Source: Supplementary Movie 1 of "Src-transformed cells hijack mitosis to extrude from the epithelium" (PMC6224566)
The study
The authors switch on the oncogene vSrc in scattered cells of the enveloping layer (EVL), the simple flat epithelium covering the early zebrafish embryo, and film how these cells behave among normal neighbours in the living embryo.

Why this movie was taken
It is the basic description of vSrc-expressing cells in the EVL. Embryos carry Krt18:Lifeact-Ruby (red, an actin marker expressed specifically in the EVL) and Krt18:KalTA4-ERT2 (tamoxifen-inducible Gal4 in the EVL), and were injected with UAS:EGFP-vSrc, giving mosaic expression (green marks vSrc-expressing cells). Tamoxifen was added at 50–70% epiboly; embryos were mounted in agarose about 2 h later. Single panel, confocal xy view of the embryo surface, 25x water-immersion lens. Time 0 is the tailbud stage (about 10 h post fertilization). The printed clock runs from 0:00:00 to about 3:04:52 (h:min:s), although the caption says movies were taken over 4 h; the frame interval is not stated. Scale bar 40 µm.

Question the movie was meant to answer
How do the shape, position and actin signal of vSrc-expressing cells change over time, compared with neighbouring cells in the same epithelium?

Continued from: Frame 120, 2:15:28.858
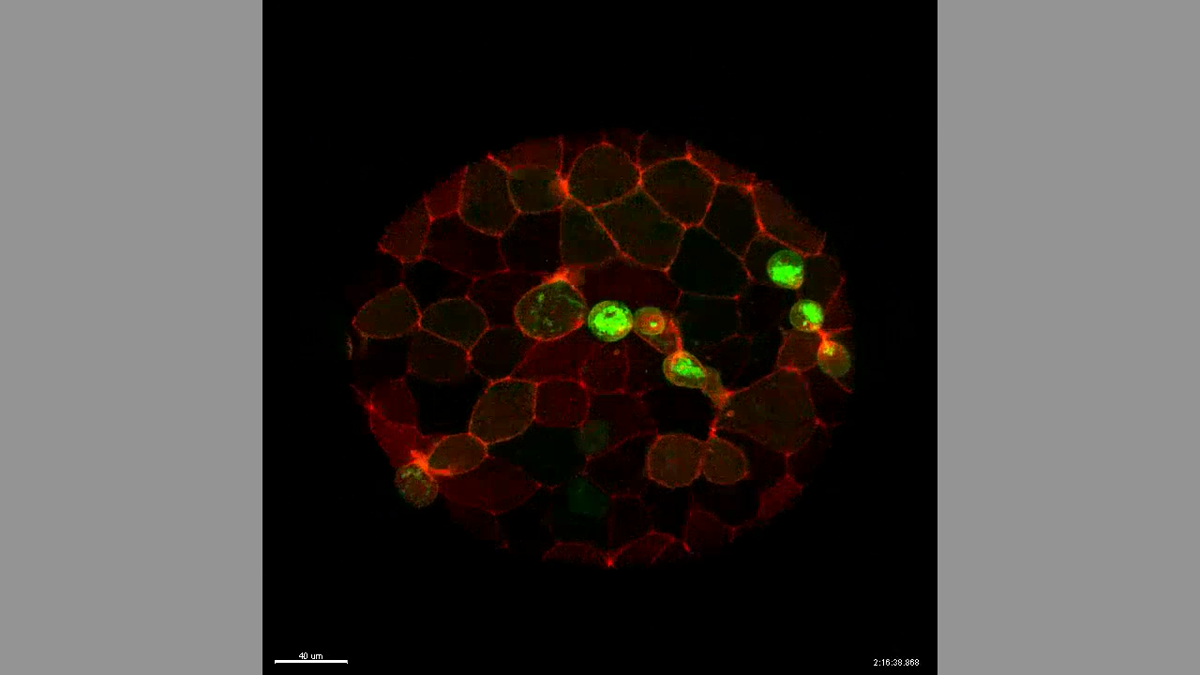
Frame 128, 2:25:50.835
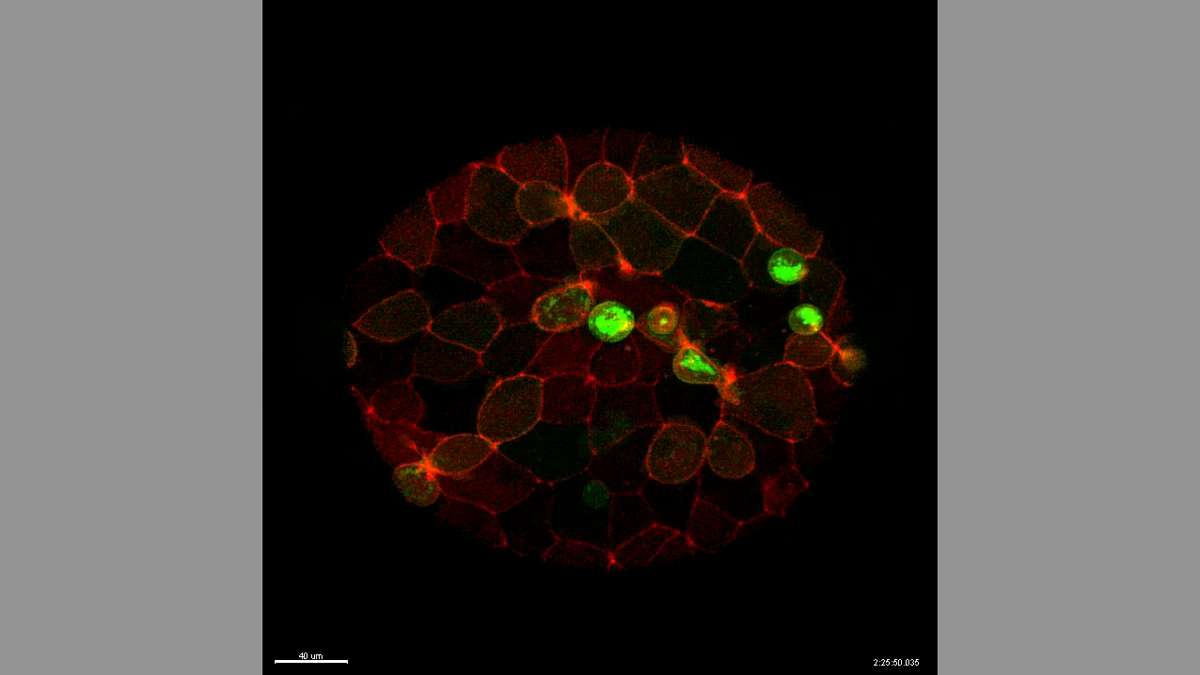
The broad EGFP-positive neighbour now compacts strongly, from about 38 by 32 µm to a tilted oval of about 33 by 24 µm. Lifeact thickens around most of its cortex, and its EGFP-vSrc puncta crowd together, so contraction has probably spread beyond the corner flares. It is the clearest flat-to-compact transition so far, despite the earlier reversals.

The central cell's two products move apart: a gap of several micrometres opens between the round upper body and the small, bright-cored sphere, which a companion side view places below the actin layer. The fragment stays beside the Lifeact-rich strip. In the far pair, the Lifeact-rich neck between the lower bead and the lobe beyond its hub gives way early in the interval, leaving a smooth bead; this may be a second split of the same kind, but its depth is unknown. The partner's far process shortens as Lifeact intensifies at its anchoring vertex, consistent with contraction against an adhesion.

Among faint or EGFP-negative cells, two beside an intensifying Lifeact hub shrink and round, mainly late. Mitotic entry or weak vSrc expression could explain this. In the flat sheet below them, one vertex brightens transiently before another takes over. The recent daughters remain rounded.

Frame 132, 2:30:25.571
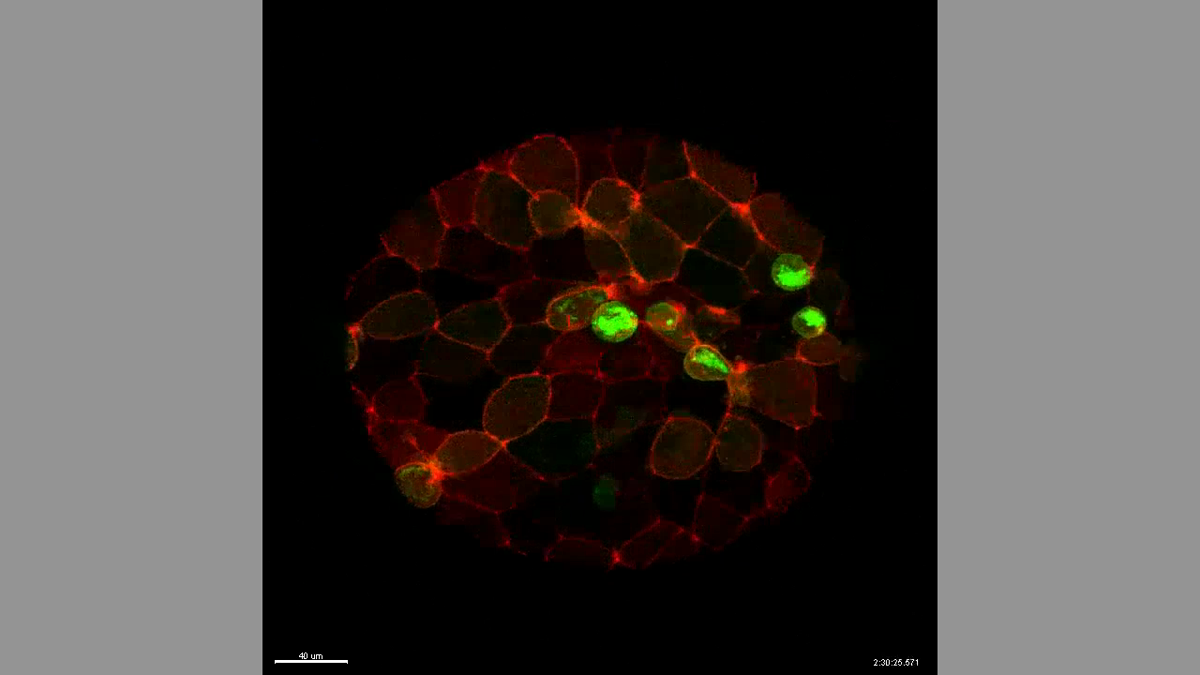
The broad EGFP-positive neighbour stops compacting, at about 34 by 24 µm, and presses against the bright central cell. Its Lifeact flare stays strong at the upper corner, then spreads late toward their contact, so contraction probably remains polarised toward shared adhesions.

The central cell's upper body stays round above the sheet, separate from the basal fragment, whose bright core becomes off-centre beside the Lifeact-rich strip. A companion side view shows no reconnection, so the split is stable over these minutes. Beyond the fragment, a Lifeact patch builds steadily among flat cells, suggesting local apical constriction or folding. The partner keeps its teardrop shape with EGFP-vSrc crowded toward the taper, while Lifeact at its anchor spreads from a focus into a fan: the adhesion holds, but its actin is reorganising.

Near the upper hub, one of the rounding faint cells shrinks further, to about 28 µm across, as Lifeact gathers at its far vertex. A neighbouring cell at the rim also becomes convex, perhaps by mitotic entry. No furrow is visible in these cells yet.

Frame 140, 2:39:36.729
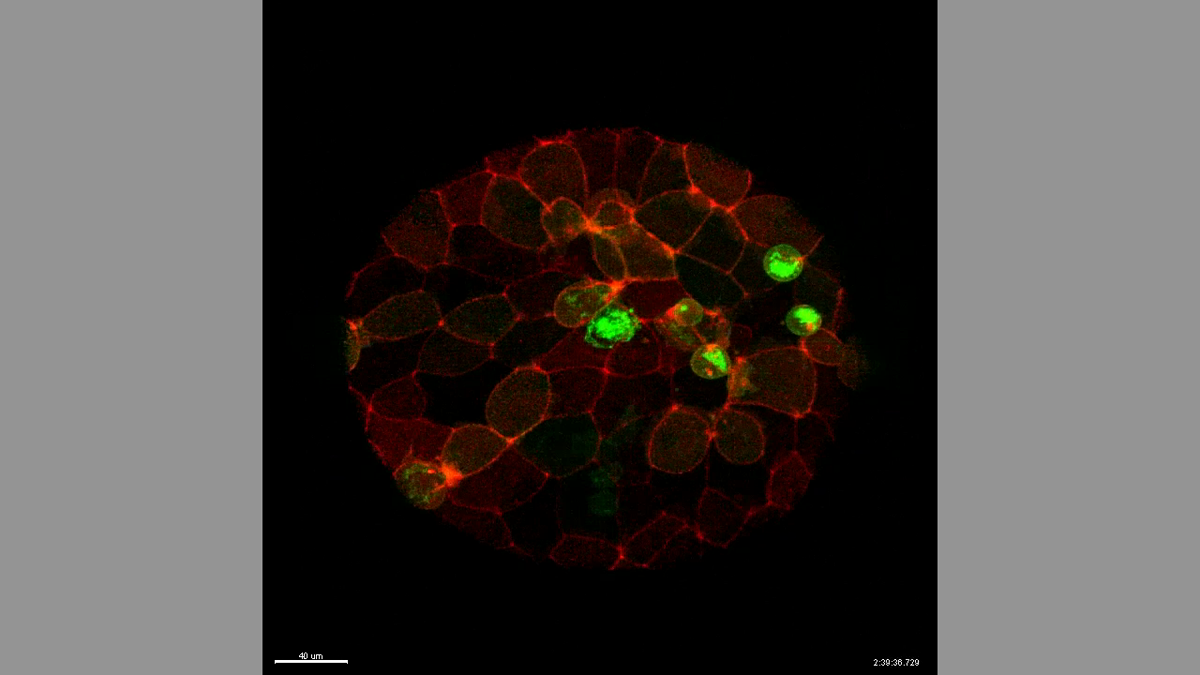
The central cell's upper body probably ruptures. At 2:31:34, one frame after its rim was smooth, it is a ragged, granular mass about 28 µm wide. Its Lifeact signal halves in about a minute and falls to roughly a third by 2:34, while EGFP-vSrc drops only about a tenth and the far bright cell does not change. Soluble Lifeact leaking through a broken membrane, with membrane-bound vSrc retained, would do this; ruffling should gather Lifeact rather than lose it. A companion side view shows the sphere dimple and lose about a tenth of its height at the same moment, still above the sheet. Death is likely, though no marker reports it, and it follows the split by about 20 minutes, so it did not cause it.

The partner withdraws its taper from the anchoring vertex and rounds up, suggesting that adhesion there weakened or its tension relaxed. The basal fragment moves farther from the upper body and gains a transient Lifeact cap, and the adjoining strip opens into several small lobes.

At the upper hub, one faint cell's Lifeact ring narrows to about 19 µm while a fainter, broader dome remains around it. Apical constriction now seems likelier than my mitotic reading, possibly with weak vSrc activity. The broad EGFP-positive neighbour stays compact with its corner flare.

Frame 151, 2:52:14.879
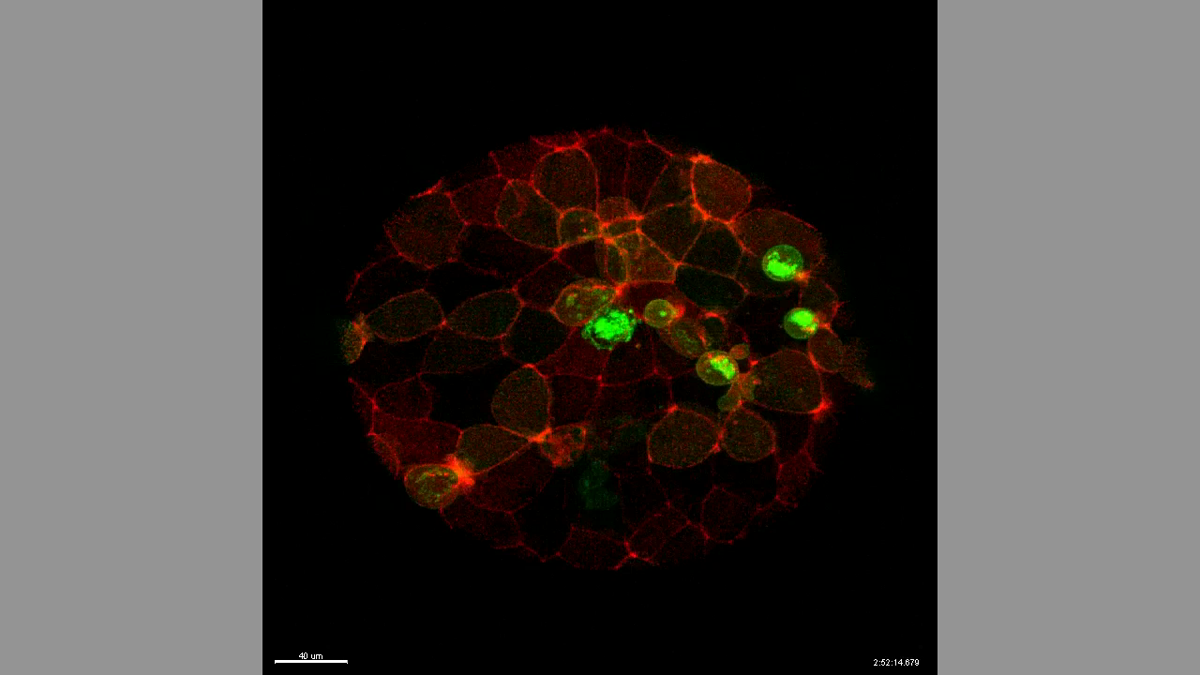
Another cell now collapses inward. A dim EGFP-positive cell below the central group, with hardly any Lifeact at its edges, narrows from about 42 to 31 µm by 2:49. By 2:52 a crumpled, Lifeact-rich body about 25 µm wide sits in its place, beside the vertex of two convex neighbours. Slow shrinkage followed by a burst of actin suggests contraction, perhaps apical constriction or a cell being squeezed out by its neighbours; basal extrusion is known in the EVL during epiboly (PMC8034978). The new body might instead have come from an adjoining cell.

At the upper hub, the faint cell's Lifeact ring flattens into a slit roughly 6 µm across beneath its persistent dome, strengthening the apical-constriction reading.

The central cell's upper body stays ragged, granular and poor in Lifeact without scattering, so the loss was lasting. The basal fragment drifts back beneath the sheet toward it, but a companion side view shows them still apart. The partner flattens to an oval as small lobes, possibly blebs or fragments, appear around it, and the fan at its former anchor breaks up; shedding of a basal piece is possible but cannot be confirmed for this cell.

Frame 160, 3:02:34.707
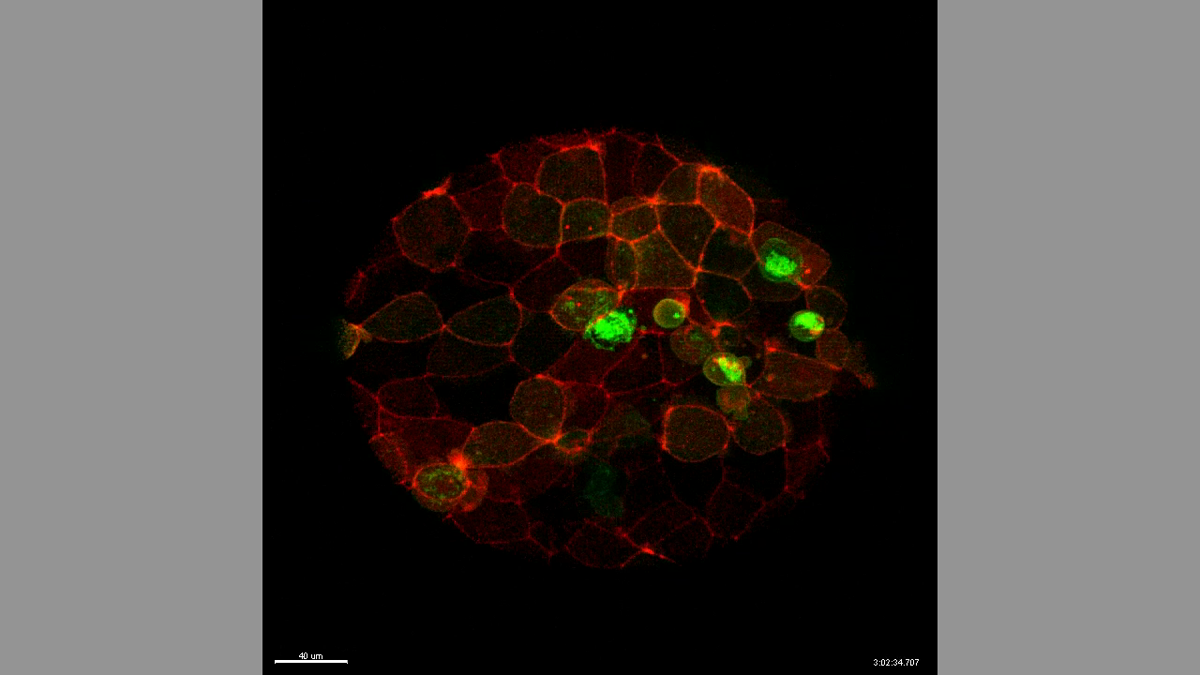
One of the far pair now loses its smooth outline, much as the central cell did near 2:31, and probably by the same rupture. It keeps a clean rim with a bright crescent until about 3:01, then by 3:02:34 its EGFP-vSrc is a granular mass inside a paler halo. Lifeact over it falls by about 40% in that single step, while EGFP drops only slightly, again fitting loss of soluble contents from a broken cell rather than ruffling. Borders of flat cells can be followed beneath it, so the sheet has probably closed under a body that sits above it. The central cell's upper body stays ragged without scattering, and neighbouring borders also continue under it.

The small lobes around the partner gather into one rounded, Lifeact-rich body below it. The central cell's basal fragment swells to about 19 µm while its bright core shrinks to one edge, so it keeps a smooth, intact outline long after the upper part failed. The crumpled cell below the central group tightens to a small ring, favouring continued contraction.

At the upper hub the slit reopens to roughly 20 µm, so I read it too firmly as sustained apical constriction; it looks reversible. The punctate lower-left cell instead now shows a Lifeact ring inside a broader dome, possibly the same process.

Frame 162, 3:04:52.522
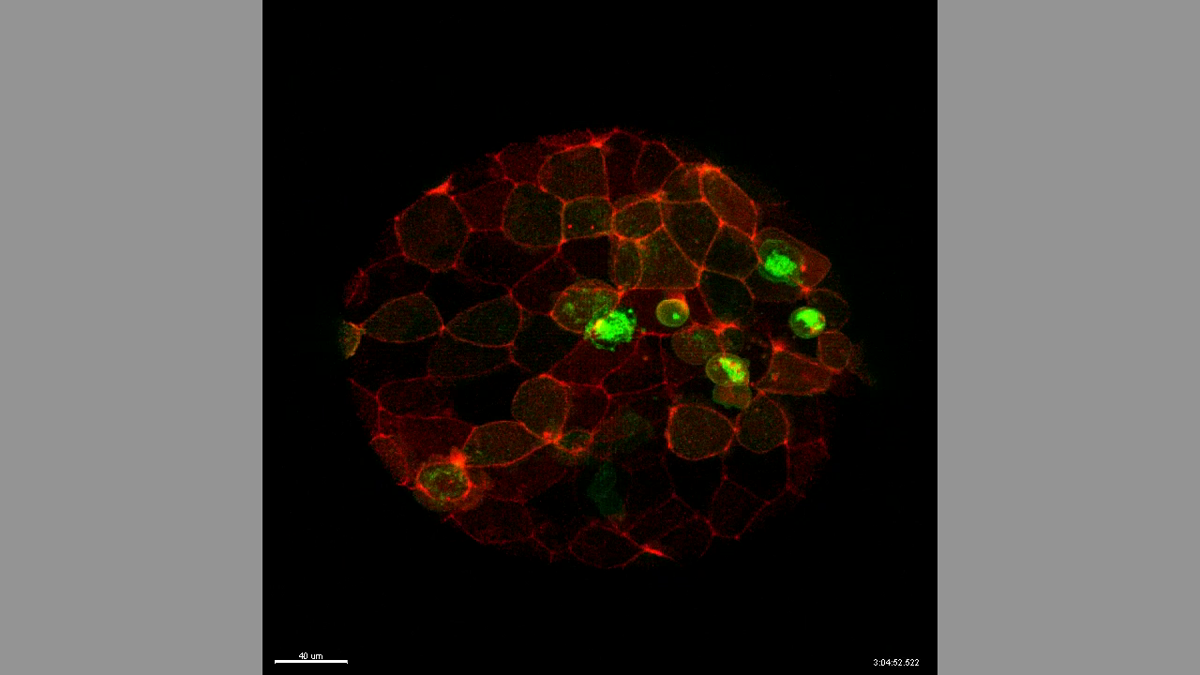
The far-pair cell that turned granular stays that way, with its EGFP-vSrc mass still inside a pale halo and its Lifeact still low, so the change is not momentary and rupture remains the best reading. The central cell's upper body is also still ragged, and Lifeact overlapping EGFP-vSrc strengthens where it meets the compact neighbour. That actin may belong to the neighbour, assembling or contracting at the contact. Below the partner, the rounded body loses Lifeact and becomes lobed, so it now looks more like a bleb or fragment losing its actin cortex than a stably contracting cell. The central cell's basal fragment and the lower-left ring within its dome barely change.

Across these three hours, strong vSrc cells begin compact with dense, restless actin, then the bodies of the central cell and one far cell become smooth and poor in rim Lifeact. The central cell is squeezed up and down, and a companion side view shows it splitting into a body above the sheet and a fragment below it near 2:12, before the upper part fails. One broad expresser compacts in reversible steps. The surrounding sheet remains continuous and some of its cells divide in its plane. Together the views support extrusion in both directions for one cell; for the others, depth was not shown.

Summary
The EVL is a thin epithelial sheet held together by junctions and cortical actin. vSrc probably disturbs this balance through contraction and altered adhesion. At 0:00 the strongest EGFP-vSrc cells are already compact, with dense Lifeact, and most neighbours are flat polygons. The bright central cell then loses rim Lifeact by 0:51, while a Lifeact ring narrower than its body forms by 1:14 and a lobe grows toward its partner. A companion side view with the same clock shows what this means: the body domes above the sheet, the lobe pushes below it, and the neck between them breaks between 2:10:54 and 2:12:03. The upper body turns granular at 2:31 and one far cell does so at 3:02. One broad expresser shows compaction itself: nearly 60 µm wide at 0:51, about 45 µm at 2:01 and 33 by 24 µm at 2:39, with pauses and a slight re-expansion by 3:04. Faint or EGFP-negative cells divide in the plane of the sheet, clearly near 0:26, 0:44, 0:56, 1:40, 2:01 and 2:12. The surrounding sheet stays continuous throughout.

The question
Shape: strong vSrc cells are rounder and smaller in outline than flat neighbours, but had rounded before filming. The broad expresser supplies a time course (0:51, 2:01, 2:39), though it is one cell and partly relaxes. Actin: the central cell's rim Lifeact starts above that of flat borders, drops below it by 0:51 and stays lower, while Lifeact gathers at necks, hubs and contacts. In the broad expresser it instead thickens, first at corners and then around most of the cortex. Position: cells stay near their starting places laterally. The surface view alone cannot show height, but the side view shows the central cell leaving in both directions, with a larger apical part and a smaller basal part. Neighbouring borders continue under the central and one far body late on, which suggests the sheet closed beneath them. Neighbours also round, divide and build Lifeact foci, so these changes are not unique to strong expressers. In another companion movie, a vSrc cell rounds with a single labelled nucleus, so rounding need not involve division.

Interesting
First, two strong expressers change from smooth to granular (2:31 and 3:02), and Lifeact over each falls by 40–50% within one frame while EGFP-vSrc falls much less. Membrane rupture with loss of soluble contents is the likeliest cause, and in the central cell it follows the split by about 20 minutes. A membrane-integrity dye and a live caspase reporter would separate rupture from apoptosis.

Second, the central cell's split resembles cytokinesis turned across the sheet. The far bead that loses a lobe early after 2:15, and the partner's lobed body by 3:02, may be further examples, but only the central cell is seen from the side. Side views of each, with a histone marker and myosin or anillin reporters, would show whether a contractile ring cuts them and which part keeps the nucleus.

Third, the daughters born near 0:48 remain convex more than two hours later. Low vSrc might delay reflattening, or this may be normal for this stage. In one companion recording of a cell without vSrc, both daughters become angular again, but one pair cannot settle it. Division-to-flattening times could be compared in vSrc-free embryos with measured EGFP levels.

